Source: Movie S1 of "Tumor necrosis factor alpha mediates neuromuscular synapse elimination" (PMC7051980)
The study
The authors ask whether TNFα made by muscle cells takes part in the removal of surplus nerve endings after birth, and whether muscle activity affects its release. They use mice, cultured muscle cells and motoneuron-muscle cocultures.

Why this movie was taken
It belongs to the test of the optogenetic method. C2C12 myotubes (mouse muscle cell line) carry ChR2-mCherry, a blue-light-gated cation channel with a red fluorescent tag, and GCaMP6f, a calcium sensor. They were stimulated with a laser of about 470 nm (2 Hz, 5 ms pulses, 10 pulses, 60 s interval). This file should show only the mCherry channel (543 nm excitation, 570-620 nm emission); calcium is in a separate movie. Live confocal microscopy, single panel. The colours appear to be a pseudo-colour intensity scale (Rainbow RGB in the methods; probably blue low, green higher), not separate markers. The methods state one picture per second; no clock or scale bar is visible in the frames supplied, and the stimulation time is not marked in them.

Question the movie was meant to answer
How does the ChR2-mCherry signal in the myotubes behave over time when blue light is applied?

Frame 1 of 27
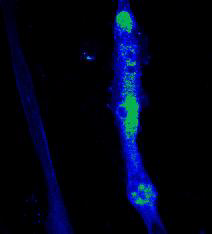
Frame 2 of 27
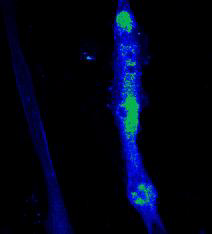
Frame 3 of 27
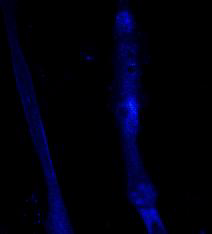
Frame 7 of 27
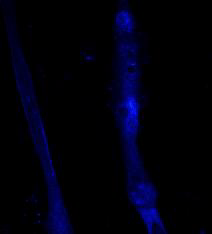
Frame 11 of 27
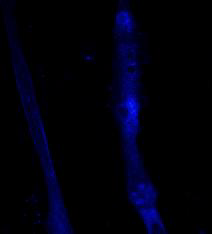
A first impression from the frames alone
ChR2-mCherry signal falls in one step, within a straight-edged area that cuts across the cell. Seen: between frames 2 and 3 the strong myotube loses about three-quarters of its tag signal in place (my earlier estimate). The far tail and the slender neighbour are spared, while the speck outside the cell dims. Known: membrane protein cannot be degraded or exported this fast, and channel opening should not dim mCherry. Inference: the optogenetic stimulus itself bleaches or darkens the reporter inside the lit area. mCherry therefore stops measuring ChR2 amount there. Any change in GCaMP6f with the same outline needs an optical control before it is read as calcium.

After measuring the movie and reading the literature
Light-bleached tag may mimic calcium and secretion signals
Blue light bleaches the red tag of the light-gated channel inside a straight-edged patch, as the authors say; in both cells that could be checked, the green rise read as calcium or TNFα release fills the same patch and follows how much red was lost, so it may be partly or mostly a light artefact, which has not been tested directly.

What is missing comes first. No movie here shows ChR2-mCherry without a green reporter, and I could not see Supplementary Fig S2, which holds the authors' controls. The cause proposed below is therefore untested.

The first reader saw ChR2-mCherry fall in one step inside a straight-edged area. That is correct. Between frames 2 and 3 the lit myotube loses 70% and a speck outside it 68%, while tail and neighbouring fibre do not change. The boundary is about four pixels wide; Movie S3 repeats it in a second cell with two straight edges. The paper calls this photobleaching and draws the lit area in Fig 1e, so by itself the finding is ordinary.

The reader also warned that a green change with the same outline needs an optical control. In 2 of 2 cells it has that outline. In Movie S2, the same cell seen through GCaMP6f, green triples at the same frame, stops at the same line within a pixel, and hardly decays over 25 frames. Spot stimulation of ChR2 in C2C12 myotubes elsewhere gives a whole-cell calcium rise within 25 ms.

A sensor that brightens should multiply its own baseline. Instead, green after light is roughly the old green plus a share of the mCherry lost: baseline coefficients 0.88 (GCaMP6f) and 0.96 (TNFα-pHluorin), neither distinguishable from 1; shares 0.61 and 0.48 in display units; left-out-block R2 0.98, against 0.91 and 0.90 for sensor gain. With mCherry loss known, baseline reporter adds nothing. Two unlike reporters follow one rule, which points to their shared partner. A green photoproduct is the simplest reading, but I saw no spectrum, and no paper I opened shows one for mCherry.

Against it: for GCaMP6f the separation needs removal of plateau pixels, and the share varies between cell regions (0.55-0.83) and fails in one pHluorin-rich patch. Relative to baseline, pHluorin gains most at the rim, as secretion would predict. Dim unlit green in S2 dips and creeps back, unexplained. The authors report no rise with RFP plus TNFα-pHluorin or of YFP with ChR2-mCherry, though RFP is listed separately from mCherry and bleaching YFP could hide a small gain. Values are colour-table units from two cells; the authors' averages cover 20-25 cells, which I cannot test. The KCl blots, nerve stimulation and knockout results do not rest on these movies.

Deciding experiment: ChR2-mCherry with no green reporter, live and fixed, same light, read at 500-550 nm. A rise confirms the artefact; its absence refutes it.

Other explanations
- True calcium rise in S2: predicts a multiplicative change of GCaMP that spreads along the fibre. In C2C12 myotubes with ChR2-GFP a 5 x 5 um spot gave a whole-cell transient within 25 ms (PMC5593883). Here the rise stops within a few pixels of the edge, hardly decays (30.9 to 29.7), and a gain scaled by local ChR2 fits worse (R2 0.91). A true component is not excluded. About 20% as main cause.
- True TNFα-pHluorin exocytosis in the lit area of S4: predicts dependence on the reporter pool and gain at the surface. The rise ignores the pool once loss is known, and per mCherry lost is lower at the rim (0.16) than deep (0.35). In its favour: relative to baseline the rim gains more (2.0-2.8 against 0.9), as the arrows in Fig 1e may show. Release set by local ChR2 and not by the pool remains possible. About 20%.
- Donor dequenching (FRET): should scale with the green donor; it does not, and a 2.2-2.9 fold rise needs more than 50% transfer between unlinked proteins. About 5%.
- Gain, focus or shared thickness: no matching rise in unlit areas, good registration, thickness covered by the baseline term. About 3%.
- Reversible mCherry dark state: may explain the flat lit red; unresolved, affects layer 1 only.
- Degradation, export or channel opening dimming mCherry: excluded by edge, speck and speed.

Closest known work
Nearest opened: PMC7051980 (source; passages, Fig 1, supplement text): same movies, states photobleaching, reads green as calcium and TNFα release. Left as new: the pixel law linking green rise to mCherry lost, in 2 of 2 cells, and the doubt it raises about those two recordings.
- PMC5593883 (passages opened): local ChR2 stimulation of C2C12 myotubes; calcium rise is global and fast. Differs from the confined plateau here; ChR2-GFP and Rhod-2.
- PMC11095934 (passages opened): blue light alone changes an mApple-based red sensor and can be mistaken for dopamine release. Nearest artefact of this kind; different protein and colour.
- PMC4575167 (passages opened): GCaMP turns green to red under 450-500 nm; opposite colour change.
- PMC11543600 (passages opened): bleached dyes turn into bluer species; organic dyes.
- PMC3153906 (passages opened): mOrange2 changes colour with 488 nm; no mCherry data in the passages.
- PMC8775990 and PMC13034455 (search openings only): mCherry bleaching and dark states.
Ten searches of titles and abstracts found no report of ChR2-mCherry bleaching mimicking GCaMP or pHluorin signals.

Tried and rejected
- S1/S2 with all pixels: loss and baseline green predict equally (partials 0.55, 0.58). The split appears only after dropping plateau pixels, a choice made after seeing the plateau. S3/S4 needed no such choice.
- Residual red as bleed-through of the new green: rejected; it is 0.28 x pre-light red (R2 0.97) and green adds nothing.
- Registration: shifting the loss map lowers the S3/S4 correlation (0.95 to 0.53 at 10 px in y), so the match is local.
- Whether the S4 edge stays sharp: not usable; it blurs with mCherry and fit errors are large.
- A green spot beside the S4 myotube does not rise (7.2 to 6.8), but it lies at or beyond the light edge, so it is not a control.
- S7 for green in ChR2 neurons: not testable.
- Supplementary Fig S2 image: not available.

